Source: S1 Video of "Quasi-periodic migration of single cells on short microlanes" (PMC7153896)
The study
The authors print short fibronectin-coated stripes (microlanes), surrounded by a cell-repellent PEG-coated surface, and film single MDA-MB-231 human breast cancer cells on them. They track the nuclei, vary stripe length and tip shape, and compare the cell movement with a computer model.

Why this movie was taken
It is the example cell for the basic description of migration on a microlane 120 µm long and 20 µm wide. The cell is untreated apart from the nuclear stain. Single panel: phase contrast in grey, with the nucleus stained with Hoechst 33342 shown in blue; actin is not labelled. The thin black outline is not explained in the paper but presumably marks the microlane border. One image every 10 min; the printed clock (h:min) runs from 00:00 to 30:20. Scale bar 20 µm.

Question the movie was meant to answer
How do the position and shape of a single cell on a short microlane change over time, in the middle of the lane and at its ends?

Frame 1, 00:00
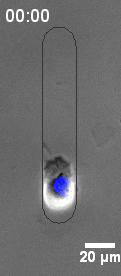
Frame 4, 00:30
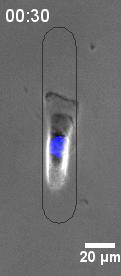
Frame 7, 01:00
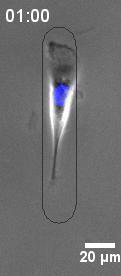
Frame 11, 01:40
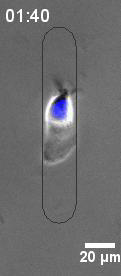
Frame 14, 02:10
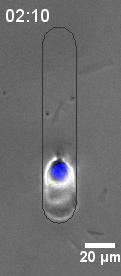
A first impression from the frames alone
Outbound and return migration are not mirror images: the nucleus stays on the far-end side of the thick body in both directions. Seen: on outbound runs (00:30, 01:00, 03:20, 06:20, 08:40, 15:30, 20:40) the nucleus lies just behind the sheet, with a substantial body or long tail behind it. On returns (01:40, 02:10, 04:20, 07:40, 16:20, 18:40, 23:20) the nucleus lies at or near the trailing edge, with the body and sheet ahead of it. Relative to the lane, the nucleus is therefore offset toward the far end in nearly every sampled frame, whichever end leads. Long thin tails are also mostly outbound (00:50-01:00, 08:40-09:30, 20:40); the main exception is the hold and recoil at 25:10-26:50. The notes say the cell reverses without turning its body but treat the two directions as equivalent. Inference: the lamellipodial polarity flips while an internal nucleus-body axis does not, so the cell alternates between nucleus-forward and nucleus-rear modes. Stronger adhesion at the starting end could give the same tail asymmetry.

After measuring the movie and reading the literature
Oscillating cell's outbound and return shapes are not mirror-images
One cancer cell shuttling along a printed stripe for 30 hours drags a long body and tail behind its nucleus in one direction, but travels with its nucleus close to its back end in the other; two other shuttling cells from the same paper look nearly mirror-symmetric.

What could not be tested comes first. Whether an internal axis persists needs a centrosome or Golgi marker; whether the lane is evenly coated needs its fibronectin image; whether cells in general do this needs many cells on rotated lanes. None is available in these files. The one generality test that could be run came out against: 0 of 2 other oscillating cells show the effect at this size.

What is seen: a breast cancer cell shuttling on a 120 µm stripe moves with different shapes in the two directions. Outbound, the nucleus sits about halfway along the cell, with a long tapered body behind it. Returning, it sits a third of the way from the rear. All 13 of 13 outbound runs have a larger rear fraction than all 11 of 11 return runs, for 30 h. The difference holds on the same mid-lane stretch, 33 against 21 µm behind the nucleus, and at similar speeds. Rears over 35 µm occur in 10 of 13 outbound and 1 of 11 return runs.

The first reader's wording needs trimming. Phase-contrast relief along the lane is strong: the sheet is darker than background facing up and brighter facing down. Using horizontal gradients only, 9 to 13 of 13 outbound runs still exceed every return run, so the long-rear, short-rear difference is not just shading. The stronger claim, that the nucleus sits on the far side of the thick body in both directions, is weaker: on returns it may be central in the body, the inner-halo difference is 3 µm, and a texture score meant to support it went the other way, being halo-contaminated.

Two causes remain about equal. The cell may keep its nucleus eccentric through reversals (about 45%), or the lane may be stickier near the starting end (about 40%). A strand held to the top in frames 154-163 speaks against the simplest version of the second; uneven coating of a printed lane in Fig 6b shows that it is plausible. S3, which is symmetric, has its lane across the shading; S4, free of phase shading, differs by only 0.04.

The source paper pictures the asymmetry in Fig 1a and Fig 5c, but neither the text read nor any of its seven figures measures it. The nearest other paper read reports a centrosome that re-establishes its place behind the nucleus within seconds in Dictyostelium. New is only the measurement in one cell; the search covered open abstracts.

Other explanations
(a) Uneven fibronectin or adhesion along this lane, so the rear sticks when leaving the bottom and lets go when leaving the top: about 40%. For: long rears point to the bottom in 10 of 13 outbound and to the top in 1 of 11 return runs; Fig 6b shows that printed lanes can be uneven along their length (blunt lane), although the round lanes there look even. Against: the run of frames 154-163 does hold a strand to the top; the rear differs even with thin tails removed (26 against 18 µm). Not excluded.
(b) Directional phase-contrast relief plus segmentation bias as sole cause: about 10%. For: relief of -17 and +16 grey levels, and S3, whose lane runs across the shading, is symmetric. Against: separation persists with the horizontal gradient only (9 to 13 of 13 runs).
(c) Nucleus overlay shifted along the lane: about 3%. Texture match peaks at 0 px but is weak (0.17) and could be favoured by overlay bleed-through; 4-6 µm would be needed.
(d) Random run-to-run variation: about 2%; 13 and 11 runs do not overlap, but they come from one cell.

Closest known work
Nearest that I opened: PMC7153896 (source), which pictures the asymmetry in Fig 1a but does not measure or mention it in the parts read. New here: the direction-by-direction measurement in this one cell and its near-absence in two others. PMC9179490 (passages read): in migrating Dictyostelium the centrosome lies behind the nucleus and is reoriented within seconds after a deviation, so that internal axis follows direction; different organism, centrosome rather than nucleus-in-body position, no stripe shuttling in the passages read. Not opened, abstract openings only: PMC7463699 (nucleus at the rear of polarising fibroblasts), PMC7500656 and PMC7380942, PMC9982589 (actin links tips to nucleus on 1D fibres). Searches 27-29, 34-36, 39 found no report of a nucleus-body offset persisting through repeated reversals; they cover only titles and abstracts of open papers, so absence is weak evidence.

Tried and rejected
First outline segmentation took the drawn lane border as cell; redone after inpainting the border. Some weak sheets stay clipped (for example frames 167-171), so front distances are less certain than rear ones. Granular texture scores were contaminated by the halo and are not used: by that score DN texture was higher above the nucleus than below (9.9 against 6.4), which is against granules always lying below, so the granule statement rests on the eye only. The strict thin-tail detector missed visible tails and was replaced by a long-rear count. The S3 bright spot may not be one granule throughout. Tracking failed on S5 and S6.

